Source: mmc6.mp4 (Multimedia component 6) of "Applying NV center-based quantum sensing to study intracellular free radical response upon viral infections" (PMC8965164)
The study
The authors use fluorescent nanodiamonds (FND) to sense free radicals in baby hamster kidney (BHK-21) cells exposed to Semliki Forest virus (SFV). In some experiments the virus is attached to the diamond through biotin and streptavidin.

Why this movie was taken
The file has no descriptive caption. It probably belongs to the virus-entry imaging, and its two colours suggest virus-diamond conjugates (DiO-SFV-FND). The virus membrane carries DiO, a self-quenching dye that brightens when diluted into another membrane; the diamond has its own fluorescence. Which colour shows which is not stated; red is probably the diamond and blue the virus dye. Particles were bound to cells at 4 °C, washed and warmed to 37 °C (time 0), then imaged every 5 s for 25 min. It is unsure whether this clip shows untreated cells, cells given ammonium chloride (used as a negative control), or conjugates in an empty dish. No clock or scale bar is visible.

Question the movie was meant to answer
Do the brightness and position of the two signals change over time, and how?

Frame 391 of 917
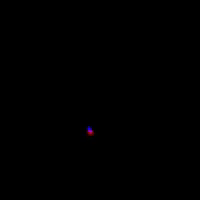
The system is probably a single Semliki Forest virus-nanodiamond conjugate, or a small cluster of them, with a DiO-loaded viral envelope tethered to a diamond through biotin and streptavidin. In other work, SFV binds surface receptors and enters by clathrin-mediated endocytosis. Within minutes, the mildly acidic endosome triggers its E1 protein to fuse the viral and endosomal membranes, releasing the nucleocapsid into the cytosol. Fusion would let the crowded DiO spread into the larger endosomal membrane and brighten, while the diamond, a stable emitter, should keep its brightness and mark where the particle is. Ammonium chloride blocks this step by neutralising endosomes. The experiment therefore asks whether the dye brightens, and whether it stays with the diamond.

Here the presumed virus dye and diamond signals lie side by side and overlap in part, so the two partners are close together and probably still linked. Their centres are offset, but virus and diamond are each smaller than the optical blur, so a shift between channels or motion between exposures could explain this as well as real separation. DiO is already detectable, so quenching is incomplete, but one frame cannot show whether fusion has occurred. No cell outline is visible, so surface, endosome and empty dish all remain possible.

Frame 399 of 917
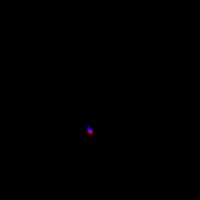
The conjugate stays in place and holds together over this interval, with no sign of a fusion event. The presumed DiO signal neither jumps in brightness nor spreads, as it should if the viral envelope had just merged with a larger membrane. The overlap between dye and diamond looks slightly stronger and the diamond's far edge slightly weaker, but this is a sub-pixel shift that could be noise or a tiny movement, so it is not evidence that the partners are drawing together.

The offset between the two centres keeps its direction and roughly its size. That makes random motion between exposures a less likely cause than I allowed earlier, and favours a fixed channel shift or a stable arrangement within a small cluster. The particle also makes no motor-like run. A conjugate held at the cell surface, a paused endosome, or one stuck to an empty dish would all look like this.

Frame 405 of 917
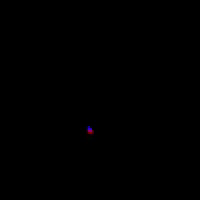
The conjugate still holds together, and its two partners probably shift slightly in the same direction, as a linked virus and diamond would. The diamond signal fades further at its far edge and creeps into the nearer part of the dye spot. The presumed DiO signal weakens strongly where the two overlap and gains only slightly just beyond, so the dye is not simply redistributed: its total falls by about a fifth, and the diamond's by about a tenth. Because a stable emitter dims along with the dye, a small loss of focus is a likely cause, and neither bleaching nor loss of dye is needed. The shift is less than a tenth of the spot's width to about a fifth of the distance between the two centres, so stage drift could also produce it. If real, it would suit a small jiggle of a surface-bound or endosomal particle, not a motor-driven run.

DiO neither flares nor spreads, so fusion is not seen here. If the clip spans the full 25 min, this is roughly 11 min after warming. For the related chikungunya virus, half of tracked particles had fused by 7-8 min (PMC7413472), so a quiet dye could mean fusion already finished, blocked or not yet begun.

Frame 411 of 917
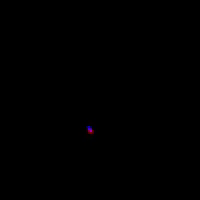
The conjugate stays together and edges forward, with dye and diamond advancing by about the same small amount along the diamond-to-virus direction. On top of this the diamond signal leans sideways, weakening on one flank and strengthening on the other, while the presumed DiO signal brightens at one point of the overlap and gains dim shoulders at its far end. The shared forward step is what a linked pair would show. The uneven sideways part may be the pair or a small cluster turning slightly, or separate noise in two dim channels.

The shoulders are the kind of spread fusion might give, but DiO dims elsewhere in the spot. Its total recovers by less than a tenth and its peak is unchanged, which does not make up what was lost in the previous interval. Dye diluting into an endosomal membrane should brighten as a whole, so fusion is still not shown. The change spans only one or two exposures, about 10 s if the clip covers 25 min, so its persistence is untested.

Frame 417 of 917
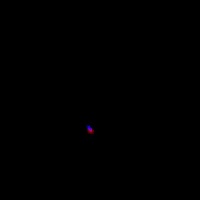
The conjugate stays together and probably makes another small movement in the same direction. The presumed DiO signal brightens at its far end, reaches faintly beyond it and dims where it met the diamond's core. The diamond signal strengthens modestly toward the dye and fades slightly at its far edge. Both partners therefore move the same way by nearly the same amount, as a linked virus and diamond would, though the step is still only about a sixth of the distance between their centres, so stage drift remains possible.

The brighter DiO peak alone does not indicate fusion. One of the two dim shoulders has faded, and the dye gains in one place while losing in another with no change in its total, which suggests redistribution rather than dequenching. Dye diluting into an endosomal membrane should raise the total signal and keep it raised. Small forward steps of this kind fit a tethered particle shifting at the cell surface or in an endosome, but not a fast motor-driven run.

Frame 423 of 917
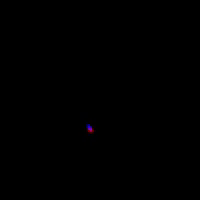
The conjugate stays intact and probably continues its slight movement, with virus and diamond again leaning the same way. The diamond signal fades further at its far edge and strengthens where it overlaps the dye, while the presumed DiO signal extends at its far end and along one flank. Since both partners have now leaned in this direction over several successive intervals, a real displacement of a linked pair is much more likely than channel noise, although stage drift would look the same. There is still no motor-like run.

DiO now gains over more of its spot than it loses, and its total rises by about a fifth while the diamond stays level, a net increase that pure redistribution cannot explain. Early dequenching in an endosomal membrane could do this, but the rise only brings the dye back to its level at the first frame, the peak does not flare, and similar shoulders have come and gone. A small refocus or shift could also explain it, so fusion would need a rise that persists.

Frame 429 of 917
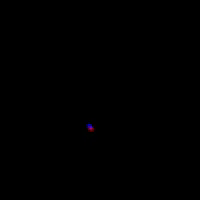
The conjugate now clearly moves as one body, with virus and diamond advancing together by nearly half the distance between their centres, the largest step so far. The diamond loses the faint rim at its trailing edge and pushes into what was dye-only territory. The presumed DiO signal retreats from the diamond's core, strengthens at its leading end and reaches faintly beyond it. Both also move toward the same flank by a similar amount. The shift builds over about two exposures and continues the direction of the earlier intervals, so noise is now an unlikely cause, and the partners are probably still linked. Steady stage drift remains possible, with no fixed landmark to exclude it.

Such a slow creep suits a particle carried by a shifting membrane, or an endosome moving in a crowded cytoplasm, better than a sustained motor-driven run.

DiO does not spread, and it loses about a tenth of its total and of its peak. The diamond dims as well, by somewhat more. The net dye gain I suspected last time is therefore not sustained, and the shared dimming suggests the pair is also leaving focus slightly. Fusion is still not shown.

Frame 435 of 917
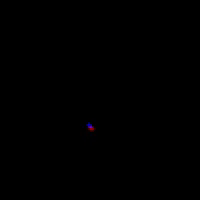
The conjugate keeps creeping forward, but its two partners move slightly apart and the line between them turns, with the virus dye advancing more than the diamond. The presumed DiO signal withdraws from the diamond's core and strengthens at its leading tip, while the diamond fades at its trailing edge. The diamond also continues toward the flank both leaned to last time, whereas the dye stays or slips back a little. Their overlap is the weakest so far. A common forward direction still favours a linked pair, with stage drift not excluded.

Uniform drift moves both partners alike, so the dye's larger and differently directed shift may mean the pair is turning on its tether or a small cluster is rearranging. The partners still overlap, and their spacing grows by only about a seventh, so this is not evidence that virus and diamond have come apart.

DiO loses about a tenth of its total and does not flare. Dye diluting into an endosomal membrane should stay bright, which weakens the case for early fusion. The particle makes no motor-like run.

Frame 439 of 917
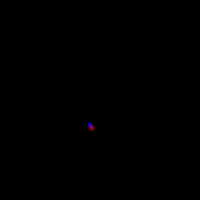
The conjugate takes another small step forward as one body, and the virus swings back sideways toward the diamond's line. Both partners advance by about the same amount and move toward the same flank, but the dye moves sideways more, so the gap that opened last time partly closes. The diamond fades along its trailing edge and reaches faintly into the dye's main spot, so the overlap between the two recovers strongly. This reversal suggests that part of the last change was flexing or noise, although the line from diamond to virus remains turned by roughly ten degrees from where it began.

The forward trend has now continued for over a minute if the clip spans 25 min, and has been faster over the last half minute. A linked pair riding on a drifting membrane or a slow endosome would creep like this, but so would a drifting stage, even in an empty dish.

DiO peaks slightly higher and loses its side shoulder, and its total rises by only a few per cent while the diamond's recovers by a little more. A shared recovery of this kind fits better focus than dequenching, so fusion is still not shown.

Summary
The system is probably one SFV-nanodiamond conjugate, or a small cluster, with a DiO-loaded viral envelope tethered to a stably fluorescent diamond. In other work, SFV enters by clathrin-mediated endocytosis, and acid in early endosomes then drives E1-mediated fusion (PMC5025721). Fusion should dilute and brighten DiO, while the diamond reports position.

These notes cover only frames 391-439, roughly 10.7-12.0 min after warming if the clip spans the full 25 min. Virus and diamond creep forward together through almost the whole interval. About a third of the path is covered by 417 and the rest, more than twice as fast, by 439. End to end they move about one spot width, or some one and a half times the distance between their centres, with the virus side leading. DiO falls by about a fifth around 405, recovers by 423 and falls again. The diamond ends about a quarter dimmer. The partners stay adjacent and overlapping, so they probably remained linked. No cell is visible, so the setting remains unknown.

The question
The movie answers this partly. Position changes: dye and diamond move together by about one spot width along the diamond-to-virus direction (compare 391, 417, 429 and 439), keeping their overlap. Stage drift is not excluded. Brightness: DiO fluctuates by about a fifth and ends slightly below its start, with no sustained rise or spread. The diamond fades by about a quarter, which for a stable emitter suggests loss of focus, and the same loss could hide a small DiO gain. The dye display is not saturated here, and in another clip of the same paper a several-fold rise of a dye-like spot is obvious, so a large rise would have been seen. Fusion is therefore not shown between 391 and 439. This does not extend to the rest of the file. Just afterwards, near frame 450, the dye signal steps up by roughly three-quarters, moves nearly on top of the diamond and then declines slowly. The diamond shifts and brightens slightly at the same step, so dequenching, refocusing or a change in how the image was encoded could all be responsible. The clip cannot be assigned to untreated cells, ammonium chloride or an empty dish.

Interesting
1. The conjugate moves slowly and with a consistent direction, faster after frame 417. It could be riding on membrane or in a slow endosome. I am fairly sure of the displacement, but unsure of its cause. In another clip of the same paper, separate particles all move the same way together, so drift of the stage or of a whole cell is a real alternative. The lack of a fast run does not argue against entry, since about half of tracked chikungunya particles stayed static before fusing (PMC7413472). Tracking several conjugates beside fixed beads, with and without nocodazole or an actin inhibitor, would separate transport from drift.

2. The virus signal stays ahead of the diamond throughout this interval. At the observed speed, delay between channels is too short to explain this. A fixed channel shift cannot be the whole cause, because the offset changes direction over the file, and two conjugates in another clip have offsets pointing in opposite directions. A cluster with virus on one side is therefore more likely. Multicolour beads would measure any channel shift, and electron microscopy of the same particle would show its arrangement.

3. The diamond moves slightly sideways relative to the dye, so the line from diamond to virus turns by roughly ten degrees between 391 and 439. The pair may be turning or flexing on its tether, which uniform stage drift would not cause. Confidence is low to moderate, because the turn builds gradually but the difference is smaller than the colour resolution of the compressed file. Sub-pixel fitting of raw data against conjugates fixed in place would test it.

